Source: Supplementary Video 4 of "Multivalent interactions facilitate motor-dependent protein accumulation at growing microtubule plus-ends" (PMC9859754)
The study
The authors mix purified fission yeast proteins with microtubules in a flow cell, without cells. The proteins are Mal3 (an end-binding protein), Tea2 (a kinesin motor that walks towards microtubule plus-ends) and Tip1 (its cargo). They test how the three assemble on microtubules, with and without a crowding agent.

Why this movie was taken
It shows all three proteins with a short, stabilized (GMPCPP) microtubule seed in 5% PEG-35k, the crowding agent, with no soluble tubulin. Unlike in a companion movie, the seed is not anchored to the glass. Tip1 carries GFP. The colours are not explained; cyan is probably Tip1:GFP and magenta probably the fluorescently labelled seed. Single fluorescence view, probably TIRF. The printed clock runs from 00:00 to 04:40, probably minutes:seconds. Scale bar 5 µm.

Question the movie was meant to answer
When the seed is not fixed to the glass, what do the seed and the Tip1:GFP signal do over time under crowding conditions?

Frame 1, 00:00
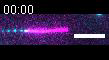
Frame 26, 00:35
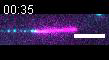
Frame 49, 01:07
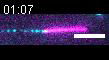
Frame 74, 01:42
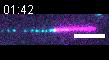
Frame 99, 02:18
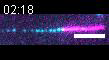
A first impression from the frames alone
A gliding seed sheds Tip1 as a row of separate, regularly spaced foci. Seen: Tip1 left behind by the trailing end stays put as foci about 0.65-0.8 µm apart in most stretches. Most gaps are already open when the lattice end clears them (about 00:44, 03:42, 03:55, 04:15). Two gaps deepen only later (after about 01:50 and about 03:24). A motor dropping cargo molecule by molecule would be expected to leave a smooth smear. Periodic foci suggest a cohesive body that stretches, pins and snaps, or a liquid thread that breaks up. Inference: both modes may occur, with heavily loaded stretches forming a thread first. The foci are near the optical and compression limit.

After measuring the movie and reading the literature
Gliding microtubule seed leaves separate protein dots
As one short microtubule slides over glass in a crowded protein mix, its rear (plus) end leaves a line of separate protein dots about 0.75 µm apart that stay in place; the paper already reports this, and how the line becomes beaded is not settled.

What cannot be settled comes first: this is one gliding seed, with no change of speed, load, PEG or surface, so the cause of the dots is untested.

A stabilized microtubule seed is pushed over glass by surface-bound Tea2, while other Tea2 carries Tip1 along it. Kinesins walk to the plus end, so the seed moves minus end first and Tip1 gathers at its rear. The first reader saw Tip1 left behind as separate, evenly spaced dots.

The dots are real. The seed glides at about 44 nm/s, leaving stationary Tip1 lines. A detector finds 13 foci with 12 gaps averaging 0.74 µm; a smooth trail with the same noise almost never yields one. Evenness is not proven: the variation is 0.26 against 0.35 for random points (p=0.11), and two foci faded.

When do dots separate? My first reading, almost at once, did not survive a retest, because glare from the passing tip had inflated early contrast. Soon after release, 6 of 12 beads have at least 80% of their final contrast, 5 have 50-80% and 1 less. Nine of 12 sharpen later (p=0.016). Synthetic trails place the typical time at 5-10 frames, 0.3-0.6 µm behind the end. The reader's mixture, mostly early with some late gaps, fits.

The best account is cohesive material that sticks to glass and beads within about one spacing of the plus end. Breakup of a short thread and pin-and-snap both remain open. No Tip1 was visible beforehand at four later bead positions. Gliding speed shows no consistent change at dots, and heavier load does not widen spacing. The fixed seed instead builds one growing blob.

One rival gains from the paper's own data. Extended Data Fig. 1c shows Mal3 alone in uneven beads along stationary seeds in PEG, so material might be beaded before it leaves. Here Tip1 shows no fixed beads on the lattice, while the same measure finds the trail, and arriving pulses do not predict dots. Mal3 was not imaged in this movie.

The finding is already published. The Results describe 'trails of droplets behind their plus-ends', similar to the Plateau-Rayleigh instability, and Fig. 1i shows them. A reviewer asked whether droplets were preformed, and the reply did not measure the trail. Similar beading of TPX2 on microtubules is described elsewhere. What remains is a modest set of spacing and timing numbers from one seed.

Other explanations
(1) Plateau-Rayleigh breakup of a short deposited thread (authors' analogy), about 0.35 (a subset of the best class). For: 9 of 12 beads sharpen after release, apparent time 7-14 s. Against: 6 of 12 already at >=0.8 of final contrast; no load-spacing relation. A long persistent thread (20 frames or more) fits badly as the general rule, though single gaps deepen that slowly.
(2) Pin-stretch-snap at the receding end, about 0.3 (the other subset). For: 6 of 12 nearly complete at release. Against: no direct sight of stretching; trailing-end speed shows no consistent change at beads.
(3) Material already beaded on the lattice falls off (reviewer 2's alternative), about 0.2. For: Extended Data Fig. 1c shows Mal3:mCherry in uneven beads along GMPCPP seeds in 5% PEG-35k without motors; Tip1 pulses reach the end. Against: in this movie Tip1 has no detectable fixed beads in the seed frame (high-pass SD about 2, half-to-half r 0.01 and -0.12; trail control SD 26.7, r 0.92), and pulses do not predict bead positions (r -0.10, lag maximum 0.16). Mal3 was not imaged here and the pulse test is weak.
(4) Pre-existing Tip1 sites on glass, 0.03: ahead-of-seed signal flat, r -0.24 with later beads versus control 0.56. Invisible sticky sites or surface motors are not excluded; one stationary spot under the seed near px 93-96 precedes a bead at 92.4 (by eye), which goes against me in 1 case.
(5) Stick-slip gliding, 0.05: speeds at beads/between 45/52, 51/46, 50/48, 47/50 nm/s, SEM 2-3; dwell versus intensity rho 0.42, p=0.17.
(6) Compression artefact, 0.03: Fig. 1i shows the same beads in the Tip1 channel.

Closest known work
Nearest: PMC9859754 (source, opened): same observation and analogy. Left over: spacing, timing and pre-arrival measurements from one seed.
PMC10284871 (opened at keyword passages): says TPX2 coats microtubules uniformly, then beads into regularly spaced droplets by the Rayleigh instability, citing Setru 2021 (not opened). Same: condensate beading. Differs: on the lattice, no motor, no gliding.
PMC9859758 (opened at keyword passages): liquid-like Kar9/Bim1/Bik1 droplets; no gliding trail in those passages.
PMC6959270 and PMC4490368: not opened, abstract openings only: TPX2 condensates; Plateau-Rayleigh on a fibre.

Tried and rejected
Withdrawn: 'nearly full contrast within a few frames of the edge'. It relied on a peak at -4 frames contaminated by tip glare; the retest gives 6 of 12 and significant later sharpening. Strict periodicity: not established (p=0.11). Visible adsorption sites: not found. Stick-slip: no consistent effect. Pulses predicting beads: none detected; the noise control (r=0.65) checks noise tolerance only. Load-spacing: none. Static Tip1 beads on the lattice: none, while the same measure finds the trail. The random null and smear control of a check were faulty (2 matched trials; 5.6 false peaks from an inflated noise estimate) and were redone in a check. Further searches found no other motor-deposited condensate trail, within titles and abstracts of an open collection.

